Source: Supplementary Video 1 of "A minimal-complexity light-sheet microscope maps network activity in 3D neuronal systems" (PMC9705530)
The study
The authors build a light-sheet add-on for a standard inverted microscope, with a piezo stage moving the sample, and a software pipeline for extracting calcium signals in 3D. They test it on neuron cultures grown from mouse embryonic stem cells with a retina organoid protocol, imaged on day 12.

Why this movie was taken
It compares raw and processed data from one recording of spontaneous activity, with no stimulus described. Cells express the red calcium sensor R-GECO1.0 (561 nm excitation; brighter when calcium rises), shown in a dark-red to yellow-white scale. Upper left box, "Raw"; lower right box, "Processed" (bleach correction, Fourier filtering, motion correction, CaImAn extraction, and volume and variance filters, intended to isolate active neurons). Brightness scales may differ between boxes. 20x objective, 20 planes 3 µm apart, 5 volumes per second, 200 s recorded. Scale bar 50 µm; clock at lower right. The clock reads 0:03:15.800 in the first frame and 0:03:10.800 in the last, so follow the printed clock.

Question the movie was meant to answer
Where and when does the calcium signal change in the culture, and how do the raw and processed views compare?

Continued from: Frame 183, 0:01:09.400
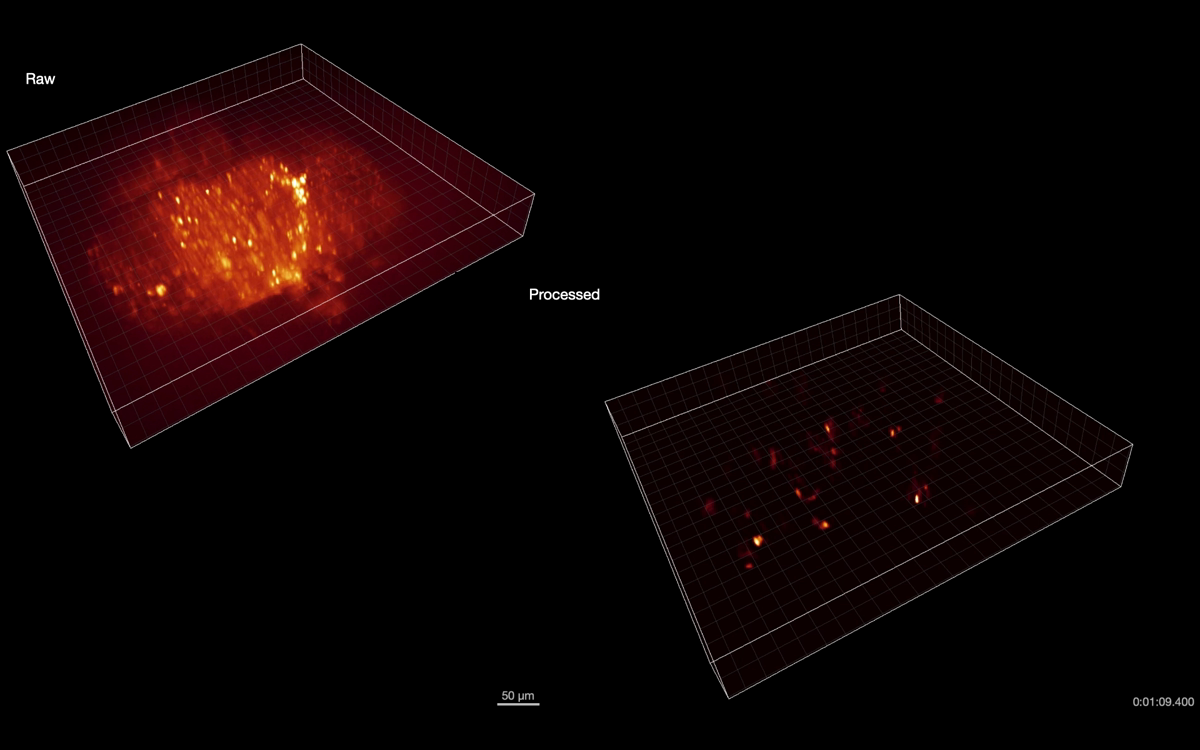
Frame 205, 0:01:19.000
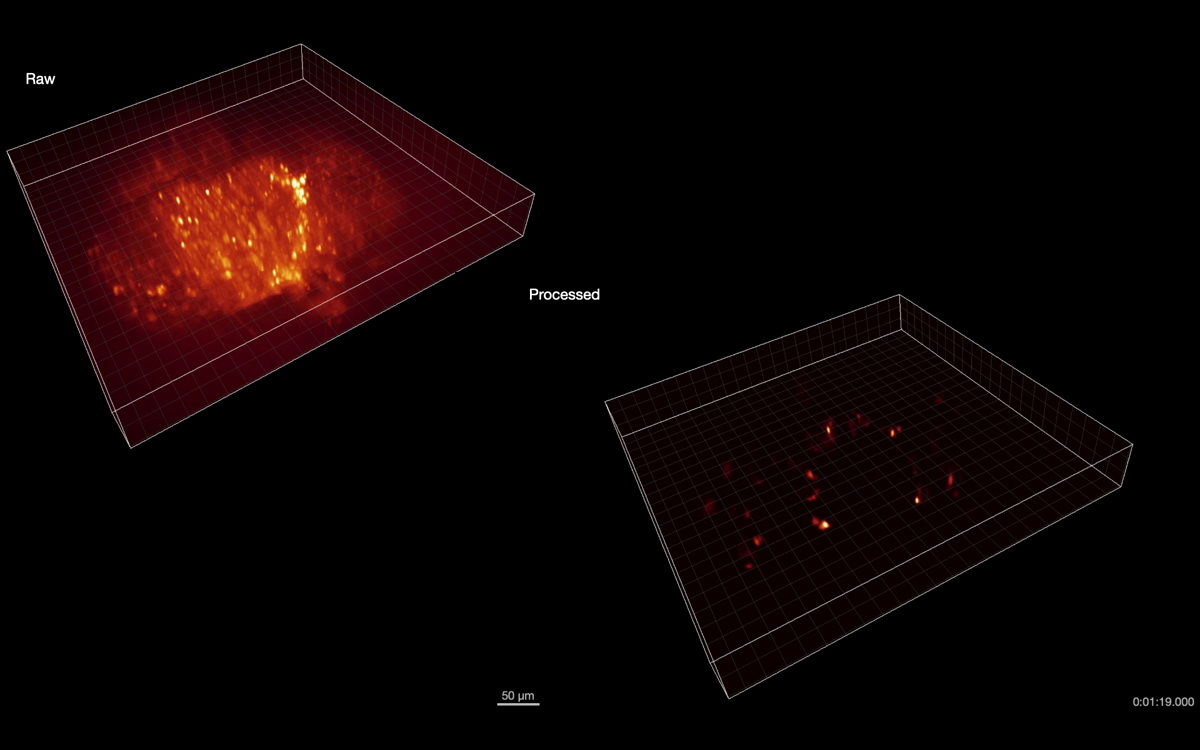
The dominant flank episode is ending. The cell holds high until about 67 s, halves by about 73 s, then fades more slowly until weak at 79 s, after about 25 s. Its matching raw spot dims 2-3 s later with a similar tail, so this decline belongs to the cell itself. A fall over many seconds is much slower than R-GECO1.0 releases calcium, so calcium entry or release probably tapers while pumps clear the rest. It is not the longest episode: one bright-rim cell and one just outside the rim have both stayed lit, at varying levels, for about 30 s or more. The flank cell about 30 µm away strengthens near 73 s, but it too is dimming by 79 s, giving little support for a lasting handover.

The cell near the front margin, which had just risen sharply, becomes the strongest by about 72 s and holds, so a single brief transient does not explain it; sustained firing or store release is likelier.

In the central mass, several weak cells go quiet by 74-76 s. A previously dark cell lights up between 76.8 and 79 s, roughly 25 µm from one of them. Beyond the rim, another rises from about 76 s. Onsets remain scattered.

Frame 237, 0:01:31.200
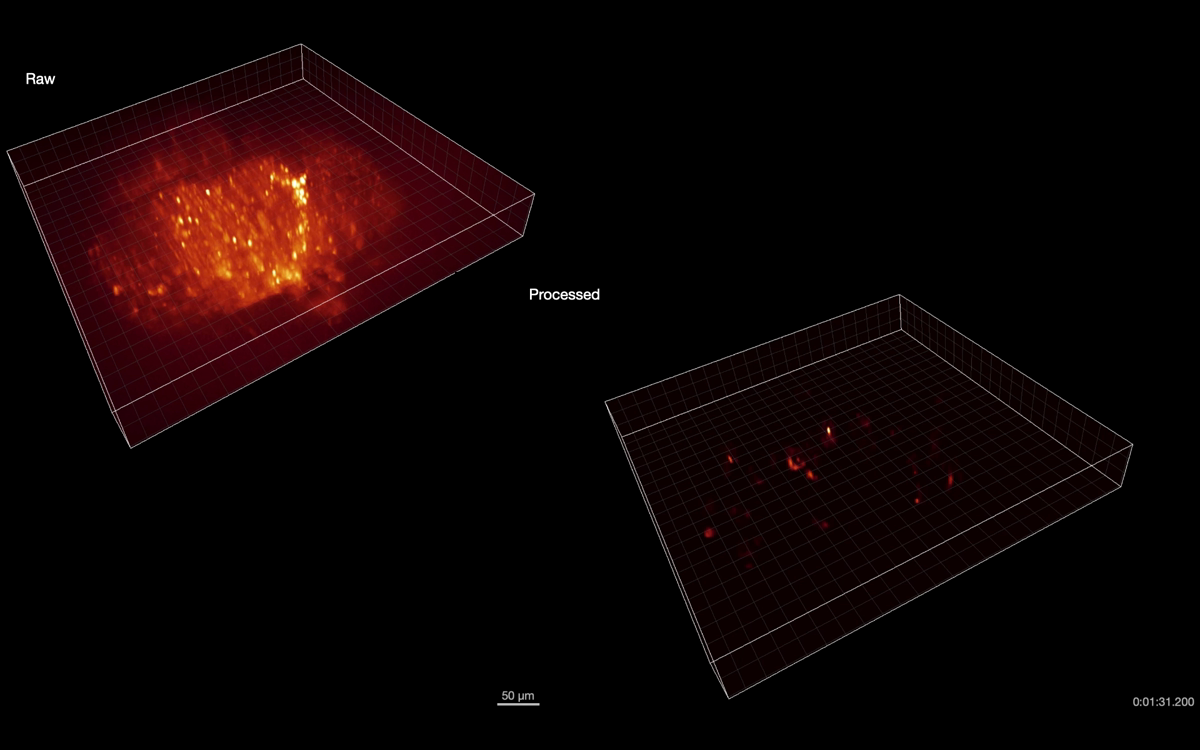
Activity thins out along the rim and front of the cluster, then restarts at three separate sites, so the culture as a whole keeps its turnover without a shared burst. A bright-rim cell fades by about 85 s. A cell just outside the rim drops sharply by 84 s, almost vanishes and partly recovers by 91 s, suggesting renewed calcium entry or release. The front-margin cell holds until about 83 s, then dims in steps and is nearly dark by 91 s. Its roughly 20 s episode is about as long as the one seen there at 28-48 s, but that was a different cell some 35 µm away, so the match says nothing about a timer within one cell.

In the central mass, a curved patch roughly 20 µm across brightens from about 88 s, beside a cell that was already active. It is large for one cell body, so several touching cells may be rising together, perhaps through gap junctions or ATP, unless extraction merged them. A cell at the side of the mass and another on the outer flank also rise by 89 s, too far apart to suggest direct spread. One cell at the back of the mass stays high throughout.

The raw view now trails: the cell beyond the rim that lit up near 76 s in the processed view brightens in the raw only near 83 s.

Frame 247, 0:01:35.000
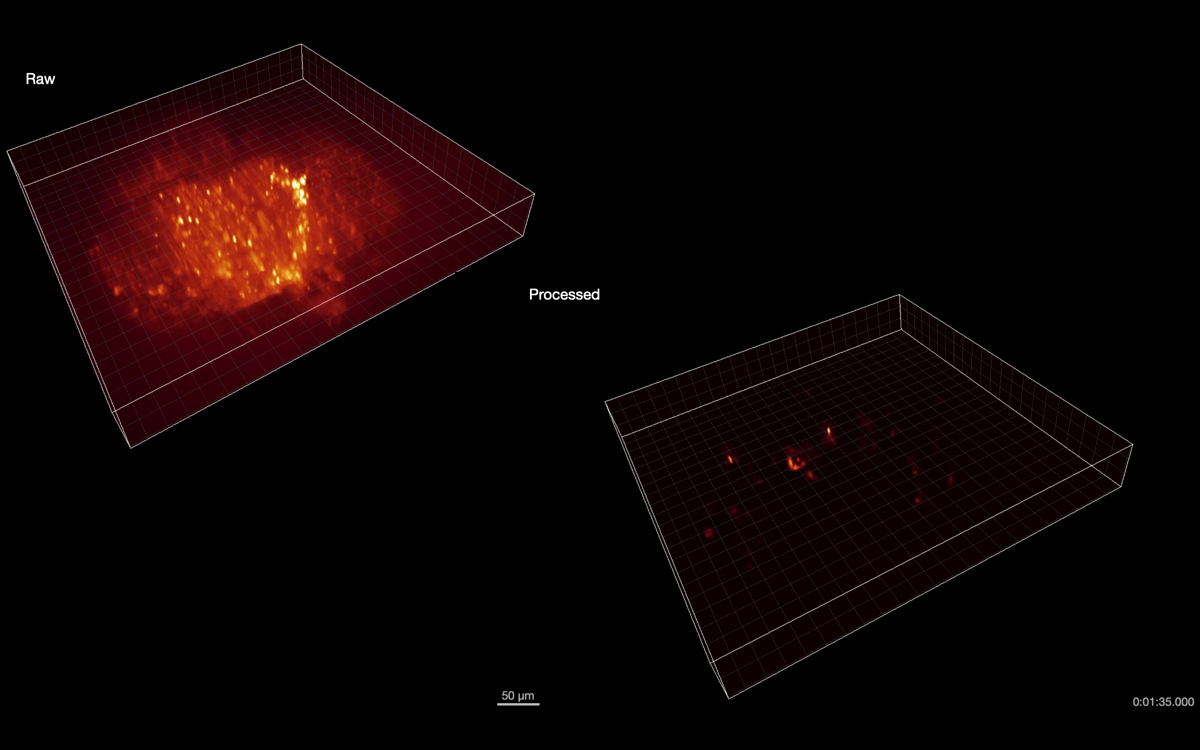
The cells are mostly ending or sustaining episodes already under way, with little new recruitment, so this is a slower stretch of the same unsynchronised turnover. In the central mass, the curved patch stays high and strengthens slightly while the cell touching it fades over about 3 s. If strong gap-junction coupling held these neighbours at a common calcium level, they should fall together, so their divergence favours separate control, perhaps with weak or slow signalling between them. It says less about coupling within the patch, which keeps its shape.

Beyond the rim, one cell dims between about 92 and 95 s, and the outer-flank cell that rose by 89 s also weakens; the front-margin cell's remaining faint signal disappears. The cell at the side of the mass remains active and is slightly brighter by 95 s, and the back cell remains lit, probably through continuing calcium entry or store release. Only a faint flank spot appears.

The raw patch is still at its resting brightness. With the raw view trailing by at least 6-7 s at the last matched events, this does not count against the processed episode.

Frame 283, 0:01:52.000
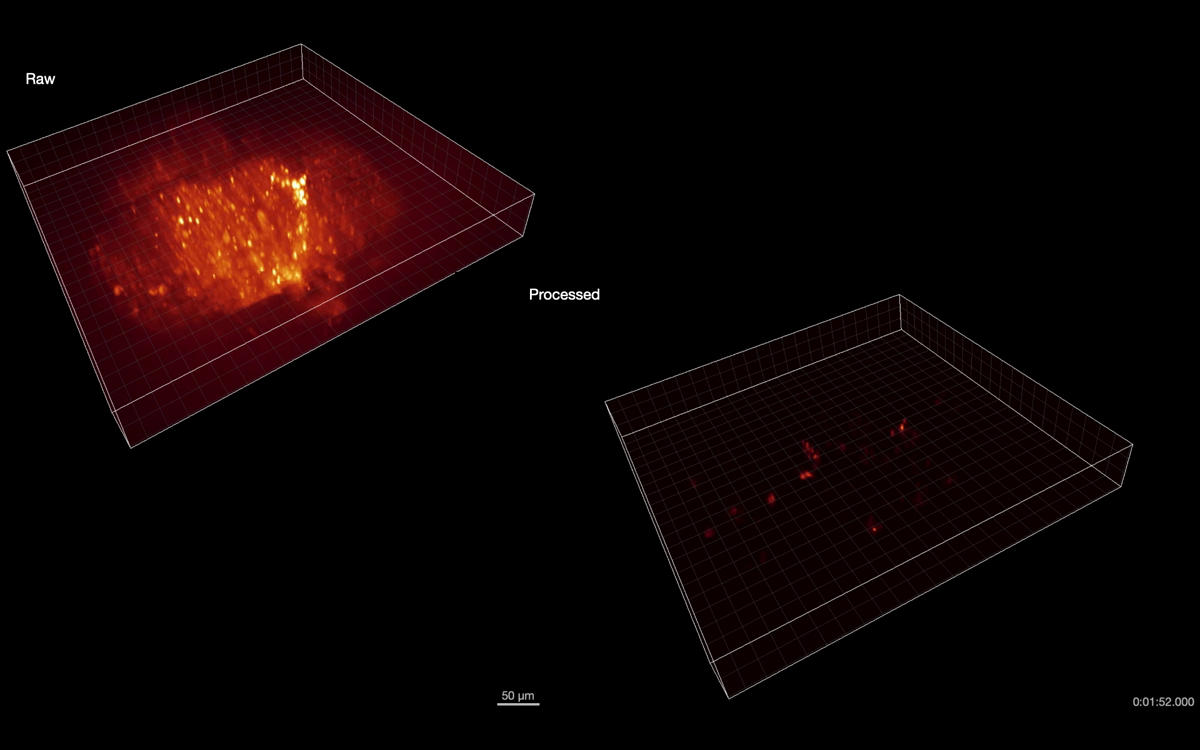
The central mass goes through a lull and then restarts, mostly through different cells. The curved patch, strong at 95 s, fades as a unit and is faint by 100 s, as its cells clear calcium; the cell at the back of the mass falls over the same few seconds. The shared decline within the patch fits coupling, or one merged source. A flank cell rises meanwhile and stays high until about 106 s, and the side cell holds to about 100 s, so neither culture-wide quieting nor general dimming explains the lull.

From about 105 s, a cell roughly 20-30 µm from the old patch switches on, and a touching pair follows by 108 s. The pair includes the position of the cell that faded beside the patch, suggesting renewed firing or store release after recovery. At the front margin, one cell flickers near 103-105 s and another, about 35 µm away, lights up by 108 s. A bright-rim cell strengthens from about 103 s, dips near 109 s and recovers. These scattered restarts still show no common onset.

The raw view confirms the patch: it brightens by nearly half between about 98 and 112 s, peaking near 107 s, some 12 s after the processed peak. The side cell follows the same pattern. Both are real, but the boxes are well out of step.

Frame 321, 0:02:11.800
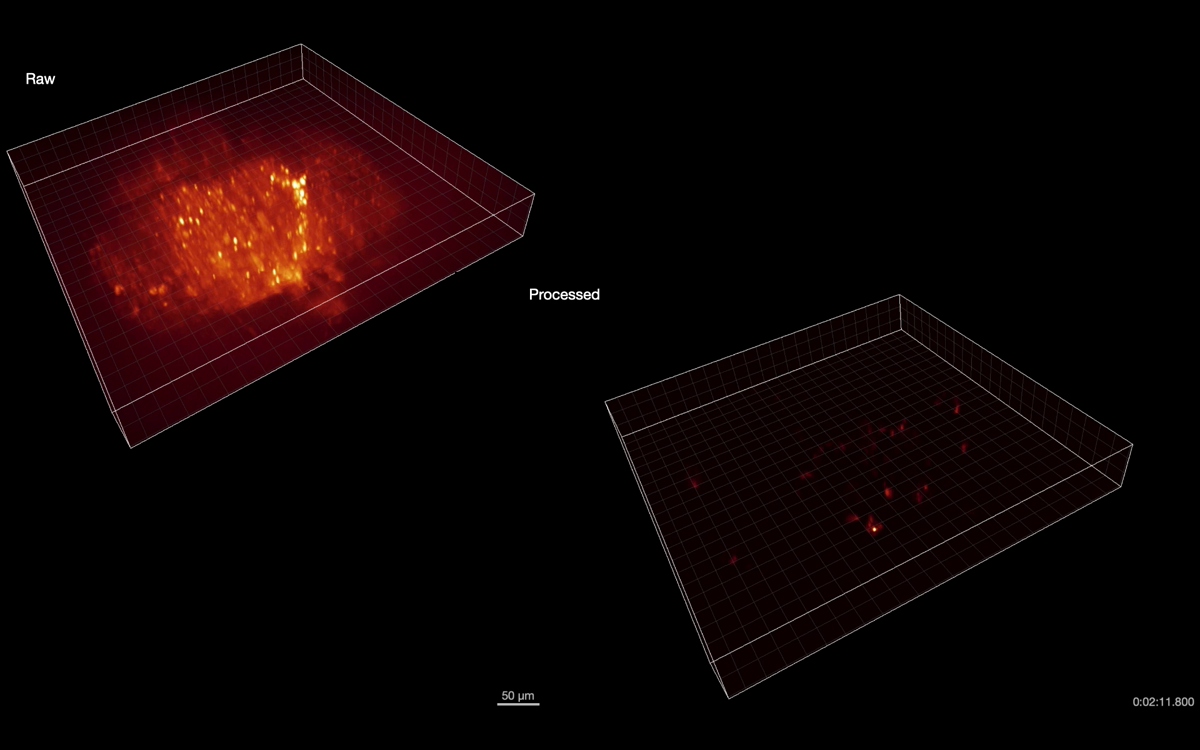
Activity leaves the middle of the central mass and builds toward its front and beyond the rim, again cell by cell. The touching pair and nearby cells fade by about 119 s. A cell at the side of the mass is strong by 114-115 s, stays high to about 121 s, then clears. By 119 s another, just inside the rim, has risen and stays lit. These two are over 100 µm apart, so direct spread is unlikely.

The front-margin cell goes dark by about 116 s, then becomes the brightest by about 125 s and holds. Its first episode lasted only about 8 s, so one cell can produce both brief and long episodes. This is not the front-margin cell active at 69-91 s, which lies more than 50 µm away, so the two cannot be compared as one cell recovering. A cell about 40 µm away peaks near 122 s, just as this restart begins, and is nearly gone by 127 s; local signalling or chance could link them.

Beyond the rim, one cell rises gradually from about 119 s and another switches on within about 2 s near 123 s. Both persist, probably through continuing calcium entry or release.

The raw view is still showing earlier events: central-mass cells active near 105-110 s in the processed view brighten there only from about 123 s.

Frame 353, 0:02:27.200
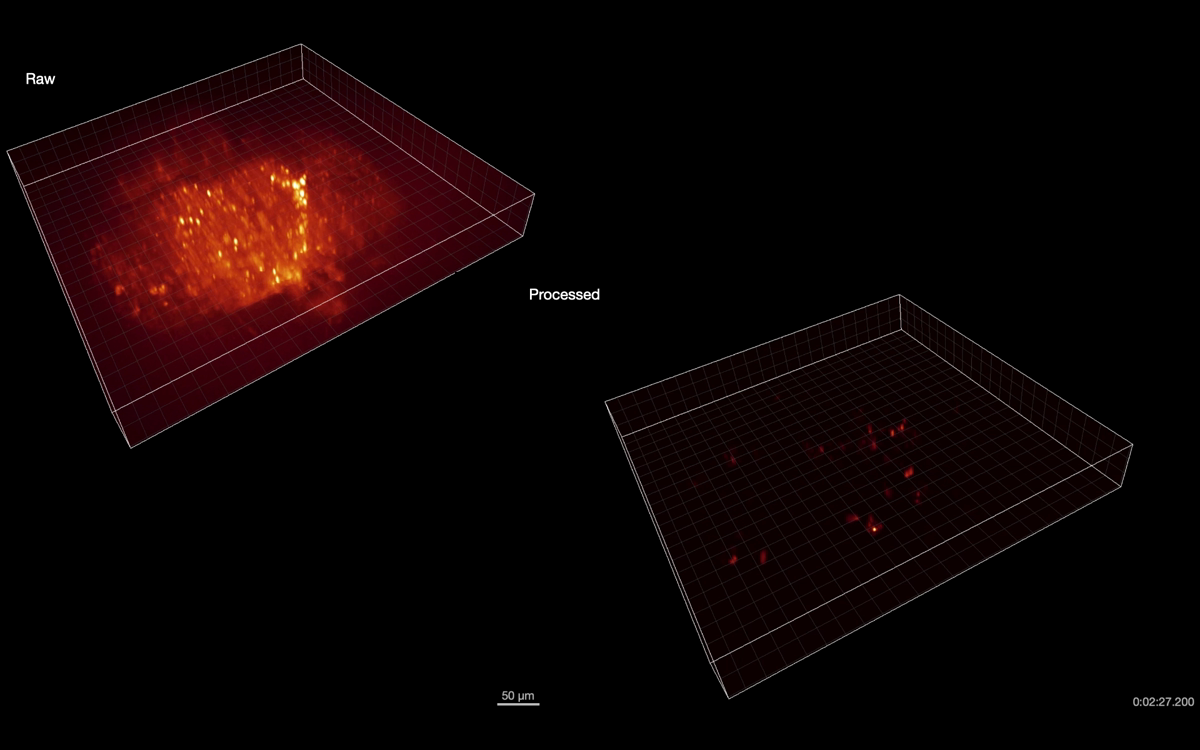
Calcium activity shifts from beyond the rim to the front flank and the bright rim, again by recruiting single cells. Beyond the rim, one cell fades by about 140 s and the other is nearly gone by 145 s. On the flank, a faint cell strengthens by 139 s and a second, roughly 35 µm away, appears near 138 s and is clear by 141 s. Both stay lit, so this looks more like recruitment than handover, though chance is as good an explanation as any signal between them.

The cell just inside the rim has mostly cleared by about 139 s, as one on or just outside the rim, some 35 µm away, switches on near 138 s and holds to 147 s.

The front-margin cell dims somewhat around 139-141 s, then recovers, and a neighbour about 25 µm away reappears with it by 145 s. It has now been active for over 20 s, probably through renewed calcium entry or store release. Their joint return could reflect coupling, shared input or imperfect demixing.

The raw view shows turnover of its own, but about 19 s late: the side-of-mass cell lights up near 131-143 s, and the cell beyond the rim rises sharply near 142 s, then fades slowly. That sharp rise and slow fall repeat its processed time course.

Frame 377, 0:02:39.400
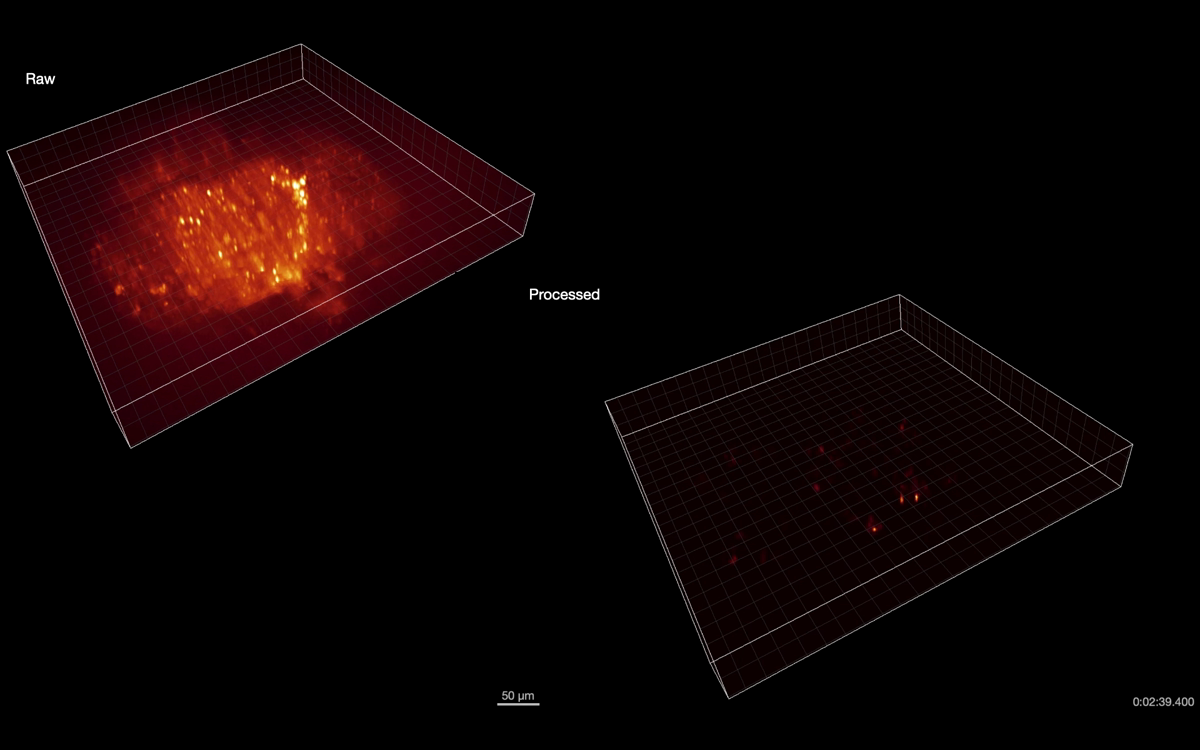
Calcium activity concentrates in a few cells along the front part of the bright rim, where neighbours are recruited one by one. A faint rim cell strengthens between 150 and 154 s while the active cell roughly 30-40 µm behind it dims. A third, about 15-20 µm away, appears by 155 s and is bright by 158 s, and the two front cells then stay high together. The first step looks like handover and the second like recruitment; slow signalling, shared input or chance all remain possible.

The front-margin cell ends its roughly 30 s episode, dark by 153-154 s, but is visible again by about 155 s and strong by 157 s. Such a short pause suggests its calcium entry or store release can restart without a long recovery. A flank cell over 150 µm away also dims and returns around then, which could hint at a shared input or a processing link. A second flank cell beside it holds steady through that gap, so the dip is not culture-wide.

The back of the rim quiets, while a central-mass cell appears faintly from about 155 s. The raw view instead shows the cells beyond the rim fading by about 154-162 s, episodes that ended in the processed view near 133-145 s.

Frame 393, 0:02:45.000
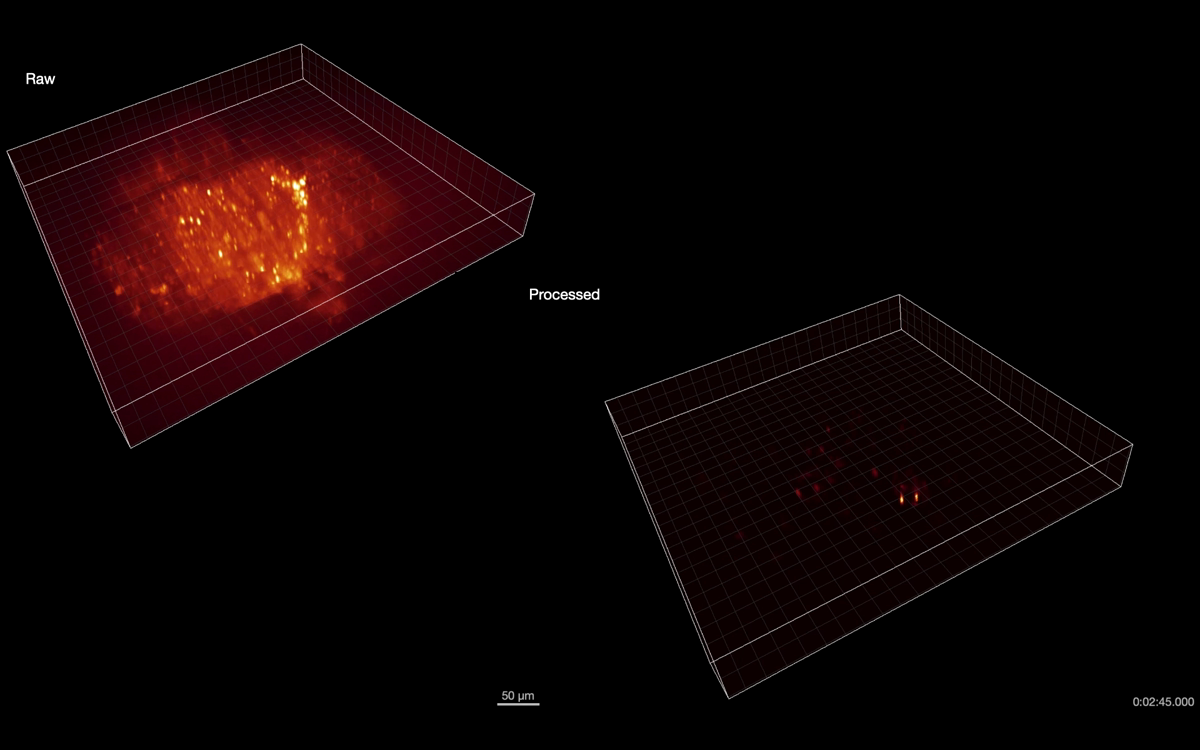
Calcium activity narrows to two neighbouring cells at the front of the bright rim, while a few weaker cells restart in the central mass. The rim pair, roughly 15-20 µm apart, stays lit throughout and strengthens to about 162-163 s, then holds to 165 s. Both cells have now been active together for at least 7 s, which supports recruitment over handover and suggests continuing calcium entry or store release in each.

The front-margin cell falls by about half between 159.4 and 161 s and is nearly dark by 163 s, so its latest episode was short. The distant flank cell fades away over the same first 1-2 s. These two also dimmed and returned together earlier, so a shared input or a processing link is possible, though coincidence remains plausible; the steady rim pair rules out general dimming.

A rim cell farther back holds to about 164 s, then fades. In the central mass, a cell appears by about 161-162 s some 20-25 µm from one already active, and both persist weakly. With the raw view running nearly 20 s behind at the last clear matches, it cannot confirm or refute any of these changes.

